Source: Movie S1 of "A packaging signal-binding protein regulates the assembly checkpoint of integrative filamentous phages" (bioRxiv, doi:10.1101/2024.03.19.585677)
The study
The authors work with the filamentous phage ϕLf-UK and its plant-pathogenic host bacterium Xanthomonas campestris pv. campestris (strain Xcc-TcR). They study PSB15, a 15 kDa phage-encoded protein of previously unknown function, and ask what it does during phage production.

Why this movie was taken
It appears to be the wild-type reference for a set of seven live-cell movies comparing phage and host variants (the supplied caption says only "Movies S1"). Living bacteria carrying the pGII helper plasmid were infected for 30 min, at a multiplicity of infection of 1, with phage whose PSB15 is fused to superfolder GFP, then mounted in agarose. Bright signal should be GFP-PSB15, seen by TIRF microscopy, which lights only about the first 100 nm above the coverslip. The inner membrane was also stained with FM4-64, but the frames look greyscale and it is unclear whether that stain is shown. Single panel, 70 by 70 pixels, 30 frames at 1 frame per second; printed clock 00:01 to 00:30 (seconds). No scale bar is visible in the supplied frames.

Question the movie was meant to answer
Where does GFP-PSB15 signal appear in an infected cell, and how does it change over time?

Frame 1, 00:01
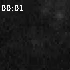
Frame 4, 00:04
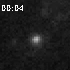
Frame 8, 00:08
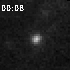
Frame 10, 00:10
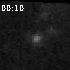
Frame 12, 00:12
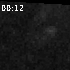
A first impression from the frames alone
PSB15 makes a complete, time-limited visit: fast gathering, flat hold, then loss without spreading. Seen: GFP-PSB15 is faint at 00:03, near full brightness at 00:04, roughly level to 00:08, about half by 00:10 and near background by 00:12, with no clear spreading or splitting while bright. Established: superfolder GFP matures too slowly for new synthesis to give this rise, and free protein would disperse from a small spot quickly. Inference: a limited load of existing PSB15 docks in a slow complex and is then let go in a distinct step. A factor that ends the visit, such as a host or phage assembly protein taking over a genome, would explain a plateau followed by fast loss better than weak binding, which should give random, graded decay. One event cannot show this, and sinking out of the TIRF layer would look similar.

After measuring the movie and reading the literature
A viral protein's eight-second stop, already plotted
In one infected bacterium, a glowing viral protein gathers at a cell pole, stays bright for about seven seconds and then fades within about two, but the paper itself plots this same spot and explains its loss as release helped by a host protein, thioredoxin, and by binding to viral DNA.

What cannot be tested comes first: there is no simultaneous widefield GFP record, no change of laser dose, and only one representative movie per genotype. Loss of TIRF signal is seen; departure from the membrane is inferred.

A filamentous phage must bring its DNA to the bacterial inner membrane before it can leave. PSB15 binds the packaging signal on that DNA and cardiolipin in the membrane. The first reader saw a GFP-PSB15 focus gather quickly, hold, and vanish without spreading, and proposed that some factor ends the visit.

The event is real. In S1 the first focus passes half-maximum at 3.4 s, varies about 9%, and falls through half at 10.05 s and 0.2 at 10.8 s. Neither position nor near-diffraction-limited width changes appreciably down to half brightness.

It is also already published. Fig. 6A shows this cell and Fig. 6B plots this focus with the same dip and fall. The text describes the plateau and a mean wild-type dwell of 8.23 s. The ending factor is the paper's central result: thioredoxin releases PSB15 from liposomes, and Fig. 7 draws release followed by loading on the export complex.

The other movies fit. Three of 5 show a complete visit: 23 s for wild type with defective packaging-signal DNA, 8 and 10 s for T7A. In the other 2, where thioredoxin function or binding is lost, the focus lasts past 90 s, although the G93D focus slides to about 0.4. Bleaching is therefore an unlikely cause of a 7-8 s visit.

Several measurements go against a clean reading. In 2 of 5 completed losses (first S1 focus, S5) the registration border shifts as the focus fades, so movement out of the TIRF layer is not excluded there. In 3 of 5 it does not, and in S6 the large shift follows the loss, as if registration had lost its landmark. A hold-then-drop shape beats exponential decay in 4 of 5 foci but loses in the second wild-type focus, which sags and rebounds. S7 broadens as it fades, so loss without spreading is not general. F15A is released normally in vitro, so the liposome assay leaves the in-cell effect of DNA binding unexplained.

Shape alone cannot prove an ending factor, since balanced arrival and unbinding followed by an end to supply would look alike. The mutants carry that argument. Whether release is timed needs a dwell-time distribution, which I did not find. The nearest other papers opened cover thioredoxin's requirement and DNA docking in M13, not a live visit.

Verdict: correct observation, plotted and explained by the authors.

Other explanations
1. Cell tilt, focus change or drift out of the TIRF layer, about 15% for S1. For: the border shift grows with the fall in S1 and S5, and a faint S1 patch moves about 5 px in the registered frames. Against: 3 of 5 losses lack it. In S6 the big shift (105 pixels) comes at frame 24, after the focus is already gone at frame 22, which suggests that registration slips because it has lost its bright landmark.
2. Photobleaching, about 4%. Against: A63D keeps about 0.7 of peak at frame 94, and a new S1 focus appears at 22 s. The S3 decline could include bleaching. Laser dose was not varied.
3. Degradation or quenching of the focus, about 4%; no test.
4. Plain unbinding of many molecules after a single arrival: disfavoured by shape for 4 of 5 foci, favoured for the second S1 focus. Continuous arrival and unbinding that ends when supply stops would also give a hold and quick loss, so shape alone does not show an ending factor.

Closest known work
Nearest is the source preprint itself (10.1101/2024.03.19.585677, opened by passages): same focus, same curve, same release idea. Left as new: only whether release is timed, which is untested.
PMC5408679 (passages opened): states thioredoxin is required for filamentous phage assembly with gp1-gp11; same host factor, no PSB15 and no live visit in the passages read.
PMC9228878 (passages opened): G5p-ssDNA binds M13 G1p/G11p in proteoliposomes; the general DNA-docking step in vitro, different protein.
PMC10480500 (not opened, abstract only): packaging signal recognition by the M13 cap; structural.
Seven searches found no other live record of PSB15.

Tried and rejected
Repeated frames: none in 6 movies (minimum mean frame difference 3.67). 
Saturation: none in S1; S2 has 1,726 saturated pixels, but only 1 near its focus, so they do not explain its persistence. 
Exponential loss: rejected for 4 of 5 foci, not for the second S1 focus. 
Spreading at loss: not in S1 first focus, S5 or the second S1 focus; S7 frame 14 does broaden (y sigma 4.0 against about 2.9) and S6 frame 21 slightly (3.0), so 'no spreading' is not claimed generally. 
Released PSB15 refilling the cell: rest-of-cell signal 2.4, 2.6, 3.9, 1.7, 1.5 at frames 9-13, no lasting rise, though the same mask sees the second focus (41 at frame 23); weak, because TIRF misses the interior and the mask was hand-placed. 
Dim patch at (51, 30) as released PSB15: not accepted; outside the outline and registration unreliable then.

